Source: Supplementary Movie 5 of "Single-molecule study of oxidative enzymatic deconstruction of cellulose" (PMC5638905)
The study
The authors use real-time atomic force microscopy (AFM) in liquid to watch single enzyme molecules on crystalline cellulose. They study fungal LPMOs, which cut cellulose oxidatively, and the cellulase CBH I from Trichoderma reesei, which cuts it hydrolytically.

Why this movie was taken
It belongs to the experiments combining the two enzymes. There are no cells and no fluorescence. Cellulose nanocrystals made from filter paper (on average about 127 nm long and 17 nm wide) lie on flat graphite in pH 5 buffer with ascorbic acid. Grey level is AFM height, brighter being higher. The first frame is labelled "LPMO added" (0 min); in the described protocol, C1-oxidizing LPMO (NcLPMO9F) acts for 45 min at 25 °C before CBH I is added. On graphite LPMO averages about 1.5 nm high and CBH I about 2.8 nm. Red dotted circles are drawn on some frames; the available text does not define them, but they probably mark enzyme molecules. Single panel; printed clock from 0 min to 93 min 45 s; scale bar 10 nm.

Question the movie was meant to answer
Does prior LPMO treatment affect how CBH I binds to and behaves on the nanocrystal surface, and if so, where?

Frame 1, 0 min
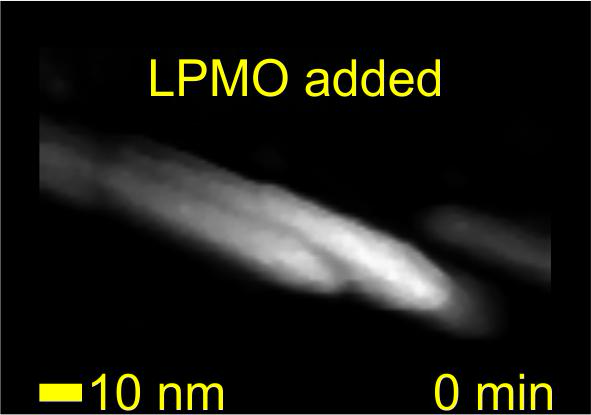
The substrate here is a bundle of crystalline cellulose: glucan chains packed side by side by hydrogen bonds and stacking, so that most glycosidic bonds are buried and only surface chains and chain ends are open to enzymes. At least two crystallites seem to lie against each other, separated by a groove; one ends short of its neighbour, and the taller one drops to a lower step at its tip. Such ledges and ends are plausible places for enzymes to gain access. A second, lower crystal lies nearby on the graphite.

NcLPMO9F, a copper enzyme that needs ascorbate as reductant plus an oxygen co-substrate, attacks chains within the crystal surface by oxidizing C1. Each cut breaks a chain and leaves new ends, one of them oxidized. From other work, CBH I threads a chain into its tunnel from the reducing end and moves along it, releasing mostly cellobiose, so access to chains often limits it. The experiment asks whether LPMO cuts change where CBH I binds and how it behaves.

LPMO has just been added, and the crystal surface looks continuous, with no distinct enzyme-sized particle. A 1.5 nm protein could be hidden on this much taller relief, so this frame serves as the starting topography and cannot exclude bound LPMO.

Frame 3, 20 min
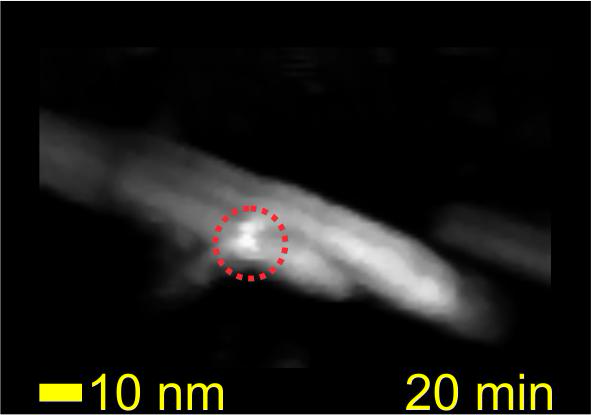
An LPMO has probably now bound to the crystal. A compact, tall particle, absent at 0 min, sits on the lower crystallite near its lateral edge, well back from its end. By the protocol CBH I is not yet present, so NcLPMO9F is the likeliest identity, though a small cluster of enzymes or a lifted cellulose fragment could look similar. Its apparent width, roughly 8–10 nm, exceeds a single protein, but the tip broadens small objects, and its jagged outline may mean it shifted during scanning.

This position along the crystal body fits an enzyme that attacks chains internally and needs no free end, since its flat copper face can dock on a crystalline surface. Binding alone does not show a cut.

A faint low patch beside the crystal, near the particle, is also new; it could be loosely attached protein or displaced cellulose. The groove, ledge and tip persist, so any oxidation so far has not visibly dismantled the crystal.

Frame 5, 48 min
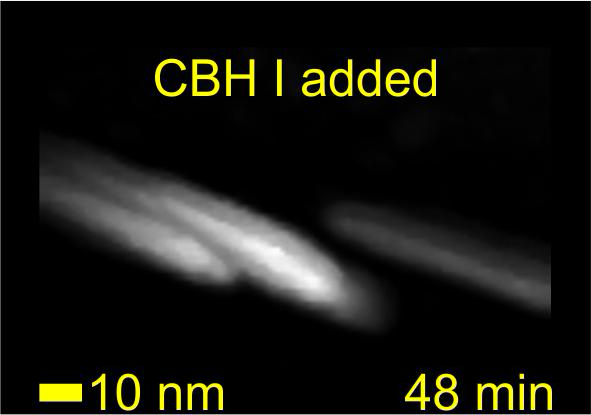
The LPMO bound at 20 min has probably let go, leaving a crystal without a visible cut as CBH I is added. The particle is gone from the lower crystallite's edge, and the low patch beside it has gone too, so both were probably loosely held. When they left within these 28 min is unknown, and the scanning tip could have dislodged them.

All the crystals have shifted together in the field, so this is drift; the crystallites have not slid past each other. Both ends remain, with no clear shortening. The groove looks sharper, but scanning conditions could do that. Oxidation may still have happened, because one broken bond in a surface chain would be too small to see here.

No distinct CBH I is visible yet. C1 oxidation turns a new reducing end into an aldonic acid, so any help to CBH I probably comes from loosened packing and exposed chain ends. The former particle site is one place to watch.

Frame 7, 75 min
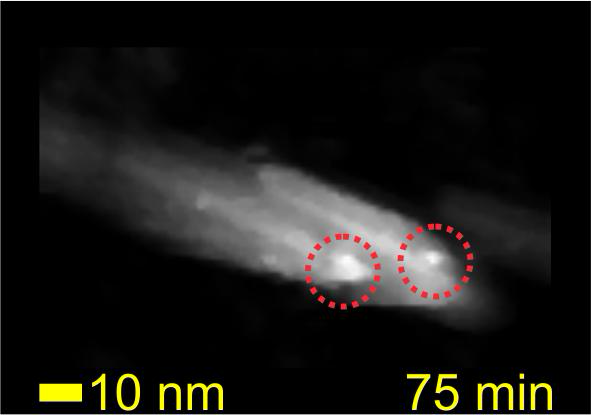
CBH I has probably now bound the crystal, and it sits where chains terminate. Allowing for drift, one circled particle lies at or very near the blunt end of the lower crystallite, and the other close to where the taller one drops to its lower step; neither was visible at 48 min. The timing favours CBH I, though LPMO may remain and height alone cannot settle identity here. The lower crystallite's particle, about 8-9 nm wide, could be one tip-broadened enzyme or several together.

Ends and ledges expose chains that CBH I can thread into its tunnel, so these positions fit its mechanism. They could mark initial binding, or enzymes that slid there and stopped; the 27-minute gap hides which.

The crystal's relief has also changed. The recess between the lower crystallite's end and the taller tip, 25-27 nm long until now, has partly filled, so that the lower edge reaches to about 15 nm from the tip. The pair is also about 22 nm wide instead of 18-20 nm, and the groove is weaker. Enzyme coating the sidewalls and recess would do this, but so would a blunter probe. Either way this is the opposite of erosion. A notch in the taller crystallite's edge might mean protein binding, lost cellulose or a scan-line jump. Whether LPMO prepared these sites remains unproven.

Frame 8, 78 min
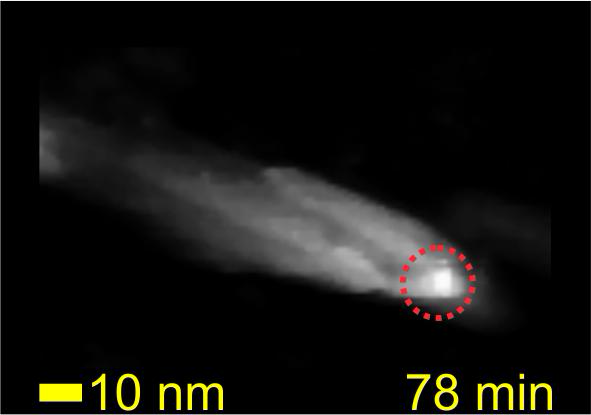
CBH I is probably exchanging between crystal ends: the particle at the lower crystallite's end has gone within three minutes, while a larger, taller one now occupies the neighbouring crystallite's tip. After allowing for drift, it lies about 5 nm from the earlier tip particle, partly across the chain direction. Simple sliding along one chain does not easily explain that. A newly bound enzyme, a shift of the old one, or hopping or clustering of two molecules could. Its blocky outline suggests it moved, or the tip disturbed it, during the scan.

In other AFM work, CBH I slides at several nanometres per second, so a continuously running enzyme could cross this whole crystal in three minutes. Occupancy near one end therefore fits stalling or repeated binding better than an uninterrupted run.

The vacated end shows no clear shortening, only a low residual bump. The taller crystallite's notch persists, making a scan-line jump less likely, but its cause remains unknown.

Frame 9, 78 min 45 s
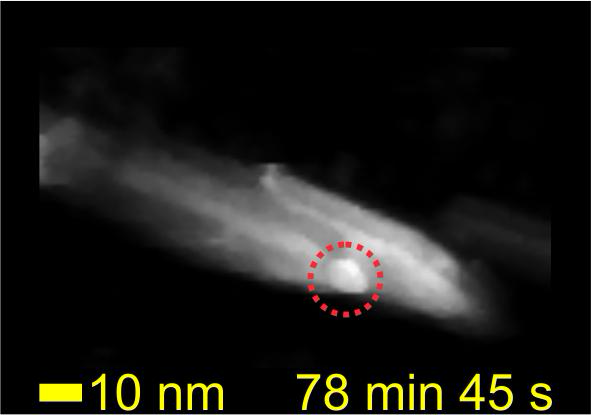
CBH I has probably rebound at the lower crystallite's end, a site that was occupied at 75 min and vacant at 78 min. Within 45 s the particle on the taller crystallite's tip has gone, and a compact one about 9 nm wide sits at or just behind the lower end, roughly 20 nm away. The crystal itself drifted only about 2 nm, so drift cannot explain this.

One enzyme sliding along its chain would not do this, because the new site is across the groove on another crystallite. Release and recapture, or one molecule leaving as another binds, fits better. Repeated use of this end suggests a favoured site, perhaps one with accessible chain ends, but does not show that LPMO made it.

The particle's straight lower edge lies along a scan line, so it may have moved or been knocked during imaging. The vacated tip shows no clear loss of cellulose, so these visits could be brief binding rather than productive runs.

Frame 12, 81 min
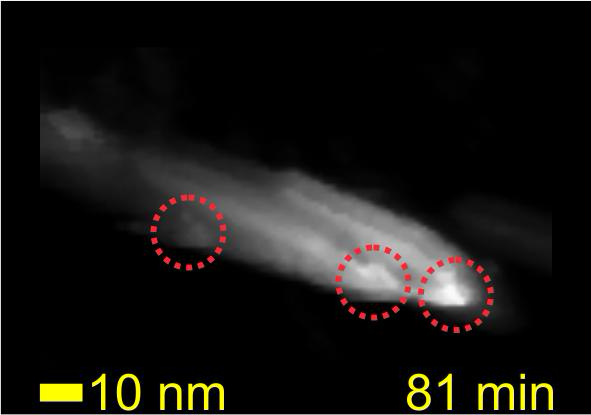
CBH I probably now occupies both crystallite ends at once, so enzymes are gathering there rather than one molecule alternating between sites. The lower end's particle first gave way to a lower, broader mound about 10 nm back along the crystallite, while irregular raised patches appeared near the end and on the taller tip. By 80 min 15 s compact particles sat at both places, about 20 nm apart. An out-and-back slide is unlikely for a one-way processive enzyme, so exchange or two molecules fits better.

Over the last 45 s both particles kept their places apart from drift, consistent with stalling or local rebinding. Their ragged shapes and straight lower edges suggest jostling during scanning, or small clusters.

A faint third particle now lies on the lower crystallite's lateral edge, about 45 nm behind the end particle. The probable LPMO at 20 min sat on the same crystallite but 16-20 nm nearer its end, so this is a different place, and nothing here links it to where LPMO was seen. It is too faint to identify.

The taller crystallite's notch has softened to a shoulder, so it is poor evidence of lost cellulose.

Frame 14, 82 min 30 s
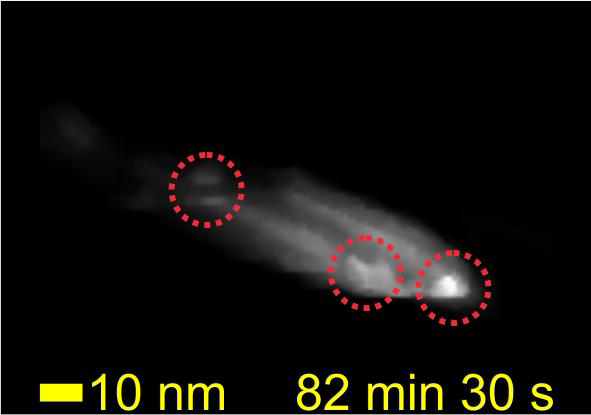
CBH I probably stays at both crystallite ends, giving the longest continuous co-occupancy so far. From 80 min 15 s to now, the two particles have remained about 19–21 nm apart after drift. A freely running enzyme would have covered far more than that small variation, so stalling or rebinding at the same sites still fits best. At 81 min 45 s the taller crystallite's particle contracted to a compact spot, with lower cellulose visible beyond it, so it sits on the shoulder of the step rather than at the extreme tip. The lower end's particle keeps changing shape, perhaps through reorientation, clustering or tip contact.

Binding along the body looks much briefer. The faint lateral particle had gone by 81 min 45 s; now two short streaks appear about 10 nm across the crystal from its site, probably protein that moved or let go within a few scan lines, although scan noise is possible.

The crystal's rear looks lower, but the neighbouring crystal has faded too, so this is not evidence of digestion.

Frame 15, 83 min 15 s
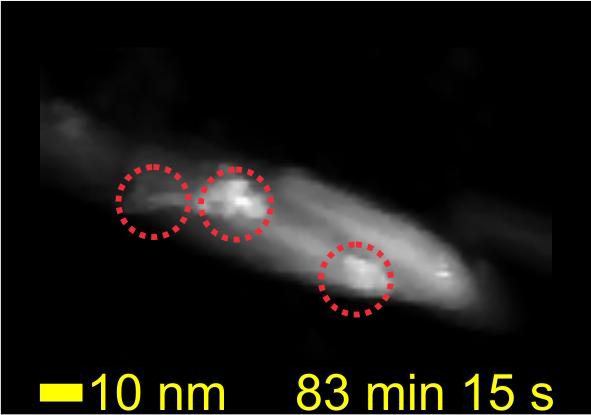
CBH I has probably now bound the crystal body in some numbers. A large, tall, lobed particle sits about 34 nm back from the lower crystallite's end, within roughly 7 nm of the streaks at 82 min 30 s. At about 15 nm across it is probably several molecules, or one enzyme jostled during the scan; a lifted cellulose fragment is less likely but possible. My view that body binding is brief now needs softening, because those streaks may have been an early visit here.

The double end occupancy has broken up. The lower end keeps its particle, now more compact, while the taller crystallite's tip retains only a tiny uncircled spot, probably an enzyme leaving or briefly touching. Fresh binding explains the new particle better than a slide from that tip about 50 nm away.

A thin strand trails rearward from the cluster and is marked separately, about 16-20 nm behind it, so it is more likely another enzyme dragged or moving during the scan than a loosened cellulose strand. The LPMO may have opened chains here, but this is unproven. The rear has regained height, so its earlier fading was not digestion.

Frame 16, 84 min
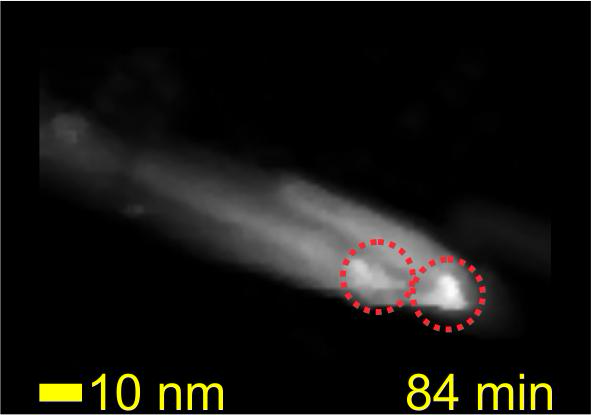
CBH I has probably left the crystal body and returned to double occupancy of the two ends. The large lobed cluster and its trailing strand have gone within 45 s, and smooth cellulose with no visible pit remains. The body binding was therefore short-lived after all, and the strand was more likely moving protein than a loosened chain.

A compact, tall particle now sits at the taller crystallite's tip, about 20 nm from the lower end's particle, the same spacing as at 80-82 min. The tiny spot I read at 83 min 15 s as an enzyme probably leaving lay only a few nanometres away, so it may instead have been one arriving. The cluster's distance from this tip, about 54 nm, is within CBH I's speed range, but the path would cross between crystallites, so rebinding or capture from solution fits better.

The lower end's particle has broken into a lower, irregular patch extending toward the tip, perhaps an enzyme shifting or detaching during the scan. Repeated return to these ends strengthens the case for favoured sites, though not for LPMO having made them.

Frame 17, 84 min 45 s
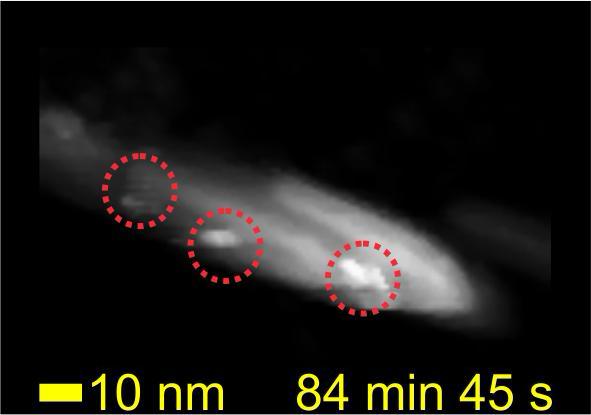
CBH I has probably left the taller crystallite's tip and bound the crystal body again, so binding away from the ends is brief but recurrent. The tip is bare and smoothly rounded, with no visible loss of cellulose. A compact new particle, roughly 8 by 4 nm, now sits about 35 nm back from the lower end's particle. It lies about as far along the crystal as the cluster at 83 min 15 s, but about 8 nm across the chains from it, at the lower crystallite's lateral edge. It is therefore probably a new site on other chains rather than a return to the cluster's place.

Farther back, about 57 nm from the lower end, faint parallel streaks suggest protein moving or letting go between scan lines, but scan noise is possible.

The lower end stays occupied, now by a ragged particle about 11 nm long stretched roughly along the chain direction. The low patch at 84 min was therefore probably a rearrangement or exchange rather than a lasting departure. Its apparent rise is uncertain, since the bare crystal also looks brighter. One enzyme cannot explain both this particle and the new one on the body.

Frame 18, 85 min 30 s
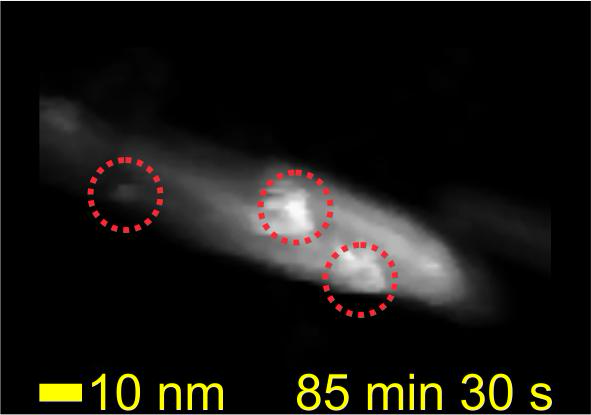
CBH I has probably left the body site 35 nm back from the lower end and bound closer to the ends, in or beside the groove between the two crystallites. A tall new cluster, about 12 nm across, sits roughly 21 nm from the lower end's particle. After drift, that is about 16 nm farther along the crystal than the lost particle but also about 12 nm across it. A slide along one chain would not shift it sideways, and the cluster is much larger, so fresh binding, perhaps of several molecules, fits better. Its comb-like rear edge suggests protein shifting between scan lines.

The lower end remains occupied, but its elongated particle has become a lower, broader mound, probably by reorientation or exchange.

A faint particle about 58 nm back matches the earlier streaks, so those were probably protein rather than scan noise. A tiny spot on the taller tip could be a brief visit. The vacated body site shows no pit, and the groove's exposed edges could favour capture, with or without LPMO cuts.

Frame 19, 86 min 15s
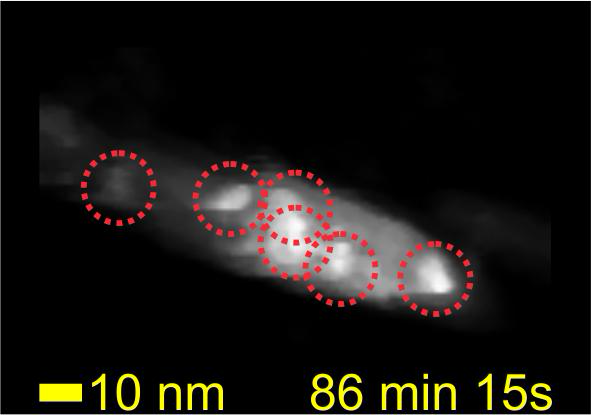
CBH I has probably reached its most crowded state so far, with six marked positions against three 45 s ago, so binding is outpacing release. The groove cluster has spread across the chain direction toward the lower crystallite, with a tall core between lower lobes. This looks more like several molecules gathering or rearranging than one sliding along a chain.

A new particle sits about 15 nm behind that cluster. After drift it falls within about 2 nm of the body cluster seen at 83 min 15 s, while the particle of 84 min 45 s lay 9-10 nm across the chains. The 83 min 15 s site is therefore the one probably being reused. Another particle now covers the taller crystallite's tip, so the tiny spot there at 85 min 30 s was probably an arrival rather than a brief visit.

The lower end's particle lies about 5 nm farther back, through a shift or exchange; cellulose beyond it shows no clear shortening. The faint rear particle has strengthened: its relief relative to bare crystal roughly doubles while the neighbouring crystal hardly changes. Crowding could come from LPMO-opened chains, slow release or enzymes blocking one another; the movie cannot separate these.

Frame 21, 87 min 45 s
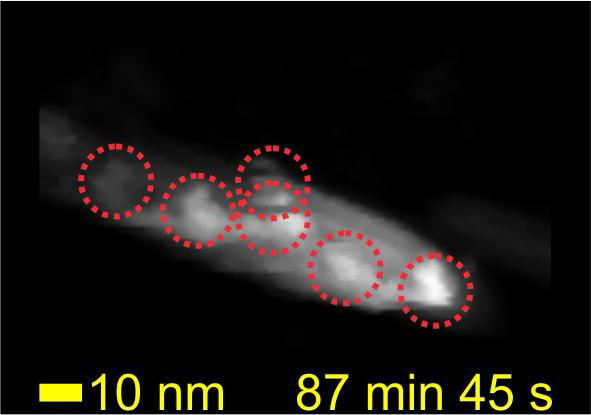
CBH I has probably reached a crowded plateau, with arrivals and departures now nearly balanced: marked positions go from six to five and back to six. My reading that binding was outpacing release no longer holds.

The outer particles stay put. The taller crystallite's tip and the lower end remain occupied about 20–22 nm apart, and the faint rear particle still sits about 57-60 nm behind the lower end's particle. It has now lasted at least 2 min 15 s, so body binding is not always brief.

The inner enzymes rearrange. The groove cluster draws together, then splits, with a thin, straight-cut piece near the taller crystallite's lateral edge, probably protein moving during the scan. The particle behind it first appears obliquely displaced, about 5 nm across the chains and 3 nm toward the ends, then about 8 nm mainly rearward. That path does not suit sliding along one chain; rebinding, exchange or jostling fits better. At 87 min it lies within about 6 nm of where the probable LPMO sat at 20 min, but one passage among several moving particles is no link. It ends about 37 nm from the lower end's particle, roughly 4 nm from the 84 min 45 s site, hinting at reuse. No pit or shortening is visible.

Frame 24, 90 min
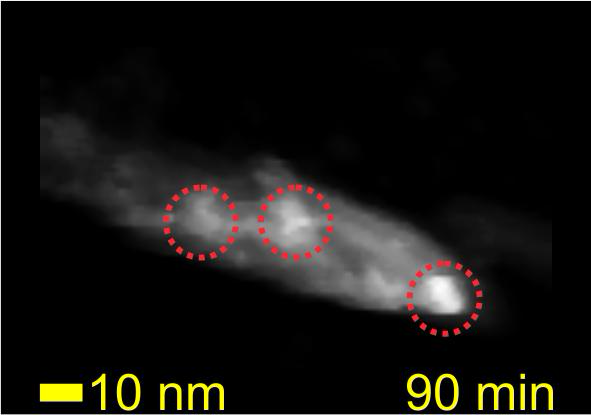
CBH I has probably left the lower crystallite's end, and the crowded plateau has thinned: marked positions fall from six to five by 88 min 30 s, then from five to three over the last 45 s. The taller crystallite's tip stays occupied, but the lower end's particle, marked up to 89 min 15 s, is gone, leaving only low relief. The ends therefore do not empty together. The marks probably overstate the loss: the rear particle shifts several nanometres, mostly across the chains, and loses its mark by 89 min 15 s, yet the rear stays raised and rough, and an unmarked bump persists at the taller crystallite's lateral edge. A streaky particle between the groove and body sites lasts one frame, at 89 min 15 s, within about 3 nm of where the probable LPMO sat at 20 min. One brief visit could be coincidence.

The interior sites now outlast the lower end. After drift, the groove cluster has stayed about 37–39 nm from the tip since 88 min 30 s, and the body particle about 56–60 nm from it throughout. My view that body binding is mostly brief now looks wrong. Such persistence suits static binding or local rebinding, perhaps at defects or LPMO cuts. The groove looks sharper with less protein over it, and neither end has clearly shortened.

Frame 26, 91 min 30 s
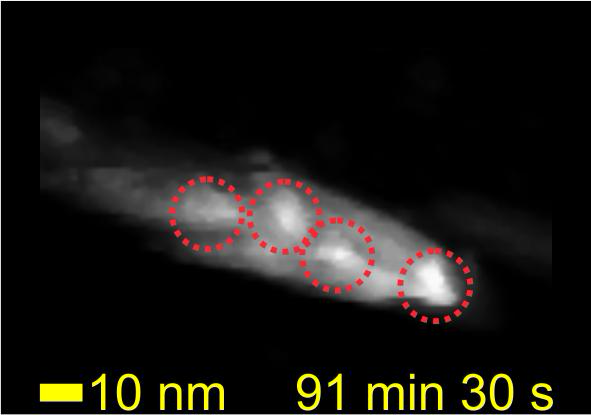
CBH I has probably rebound near the lower crystallite's end, so the drop in marked positions at 90 min was a brief dip rather than a lasting trend. A fourth marked particle is present by 90 min 45 s and persists, first low and diffuse, then more compact. It stays about 23–24 nm from the taller crystallite's tip, slightly farther than the earlier 20–22 nm, so it may have landed a few nanometres behind the old end site or regrouped from the low relief left there.

The other enzymes largely hold their places. The tip stays occupied, the groove cluster remains about 39 nm from it, and the body particle ends only about 4 nm nearer, too little to distinguish a short slide from jostling. Their outlines change more than their positions, suggesting reorientation or exchange. This again favours static binding or local rebinding, perhaps at defects or LPMO cuts, while the crystal shows no clear shortening. The unmarked roughness at the rear also persists, so the marks do not capture all the raised material.

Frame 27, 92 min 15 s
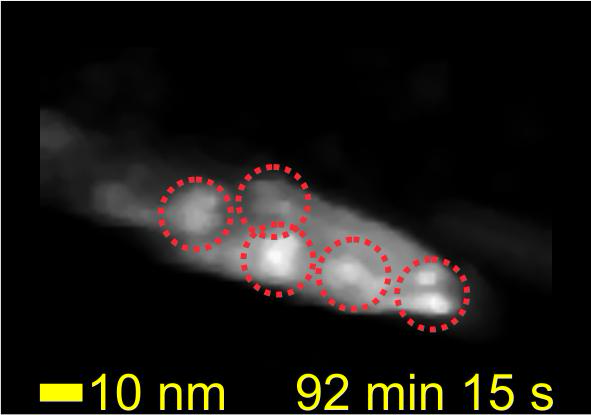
CBH I has probably gathered again in the crystal interior, with five marked positions instead of four. A tall, compact particle, among the highest on the crystal, now sits on the lower crystallite about 18 nm behind its end particle. Only a faint, low patch remains nearer the far edge, where the groove cluster was. The cluster may have split, shifted about 8 nm across the chains, or largely released while another enzyme bound beside it; none of these looks like sliding along one chain.

The lower end's particle is lower, broader and back about 19 nm from the taller crystallite's tip. A short slide toward the end would fit, but so would the jostling or exchange seen here before.

The body particle retreats about 4 nm, undoing its previous advance, so that advance was probably jostling; a one-way processive enzyme should not reverse. At the tip, protein appears as two pieces about 6 nm apart, perhaps two molecules or one moving during the scan. Neither end has clearly shortened.

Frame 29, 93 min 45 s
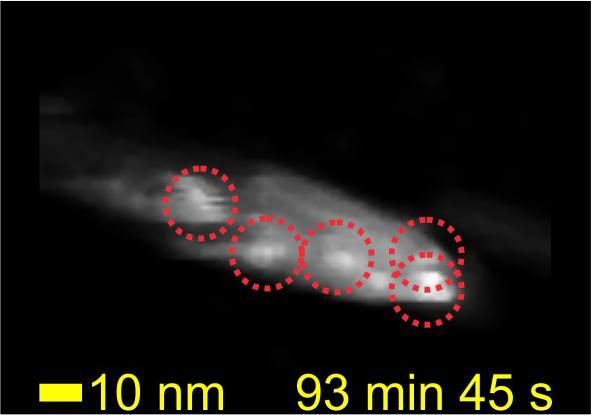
CBH I probably keeps exchanging among the same few sites, with no run along the crystal caught. Marked positions dip from five to four at 93 min, then return to five. The two inner particles are first replaced by one tall cluster near the old groove site. By 93 min 45 s that cluster has gone, and a lower particle sits about 39 nm from the taller crystallite's tip, within 2-3 nm of its place at 92 min 15 s. Local recapture fits this sideways swap and return better than sliding. In other work most CBH I molecules on cellulose stay static, for about 89 s on average, and runs last about 20 s (PMC8390518), so runs could still fall unseen between these 45 s frames.

The lower end's particle moves back to about 23 nm from the tip, so its previous advance was probably jostling or exchange too. The body particle has held its place within a few nanometres since 87 min 45 s, though scan lines now cut it into streaks, so it is probably mobile or loosely held. At the tip, the paired pieces become one tall particle beside a faint, separately marked patch, perhaps molecules regrouping.

Neither end is clearly shorter, so visible occupancy has not meant visible digestion. Enzymes gather at both ends and along the body, consistent with LPMO opening interior sites, but this movie has no CBH I-only crystal, so LPMO's role remains unproven.

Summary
Crystalline cellulose exposes only its surface chains and ends. NcLPMO9F oxidatively cuts surface chains, which may loosen them, while CBH I threads a chain and hydrolyses it processively. At 20 min a probable LPMO sat near a lateral edge, about 26 nm behind the lower crystallite's end; by 48 min, as CBH I was added, it had gone and no cut was visible. By 75 min probable CBH I occupied the two crystallites' ends, and the recess beside them had partly filled, by enzyme or a blunter probe. The tip emptied and refilled until 84 min 45 s, then was occupied in every frame from 86 min 15 s; the lower end was marked continuously from 80 min 15 s to 89 min 15 s. Interior binding was faint or brief at first, with a cluster at 83 min 15 s gone by 84 min. It then built up to six marked positions at 86 min 15 s and 87 min 45 s, and one body site stayed occupied for the last 6 min. Marked positions fell to three at 90 min, then recovered to five by 93 min 45 s, while the rear stayed raised without marks. Sideways jumps and returns suggest rebinding, exchange or static binding, though short runs could fall between the 45 s frames. Neither end visibly shortened. Enzyme identities are inferred from timing, and broad particles may be clusters.

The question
Partly. The movie shows where probable CBH I binds after LPMO treatment: the crystallite ends (78 and 84 min) and, increasingly, the groove and crystal body (83 min 15 s, 86 min 15 s to 87 min 45 s, 93 min 45 s). Its behaviour is repeated or lasting occupancy and exchange, with no sustained sliding caught. The paper's CBH I-alone movie (Supplementary Movie 2, 78 s on another crystal) never has more than two marked enzymes at once, so crowding here fits a boost by LPMO, but time, dose and crystal are not matched. According to the authors' response to reviewers, the height display is offset by 4 nm to show the top surface and sidewall binding also rose, so the marks undercount. If LPMO helps, new chain ends are an unlikely reason: C1-oxidized ends are poor attack sites for this CBH I (PMC8047454), so loosened chains are the better guess. No cut is visible, and the probable LPMO site saw only a brief visit within about 3 nm at 89 min 15 s, with others 4-7 nm away (87, 92 min 15 s and 93 min 45 s), which could be chance. With LPMO possibly still present, the movie alone cannot show that pretreatment caused this pattern.

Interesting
1. Ends filled before the interior. Enzymes may take easy sites first, or interior sites may open slowly through continuing LPMO action or CBH I itself. The order is fairly clear here, but this is one crystal, with no frames between 48 and 75 min, and the cause is a guess. Test: remove LPMO before adding CBH I, vary enzyme concentration, and map first-binding positions on many crystals.

2. Particles return to nearly the same places, and the groove-side particles swap across the chains and back (92 min 15 s to 93 min 45 s). In the CBH I-alone movie, enzymes also return repeatedly to two sites about 50 nm apart, so favoured sites need not be LPMO cuts; natural defects could capture enzyme. I am moderately confident of reuse, less of mechanism, since the tip may push protein. Test: faster, lower-force AFM on the same crystal before and after LPMO, plus fluorescently labelled CBH I.

3. Minutes of occupancy left no visible shortening. Elsewhere about 90% of CBH I molecules bind without moving, for about 89 s on average (PMC8390518), so sites held for 6-9 min suggest serial rebinding or clusters, mostly unproductive; blocking by neighbours is possible, and loss of a few chains could escape detection. I am fairly sure of the observation, not the reason. Test: compare catalytically dead CBH I, and measure cellobiose release alongside height profiles.

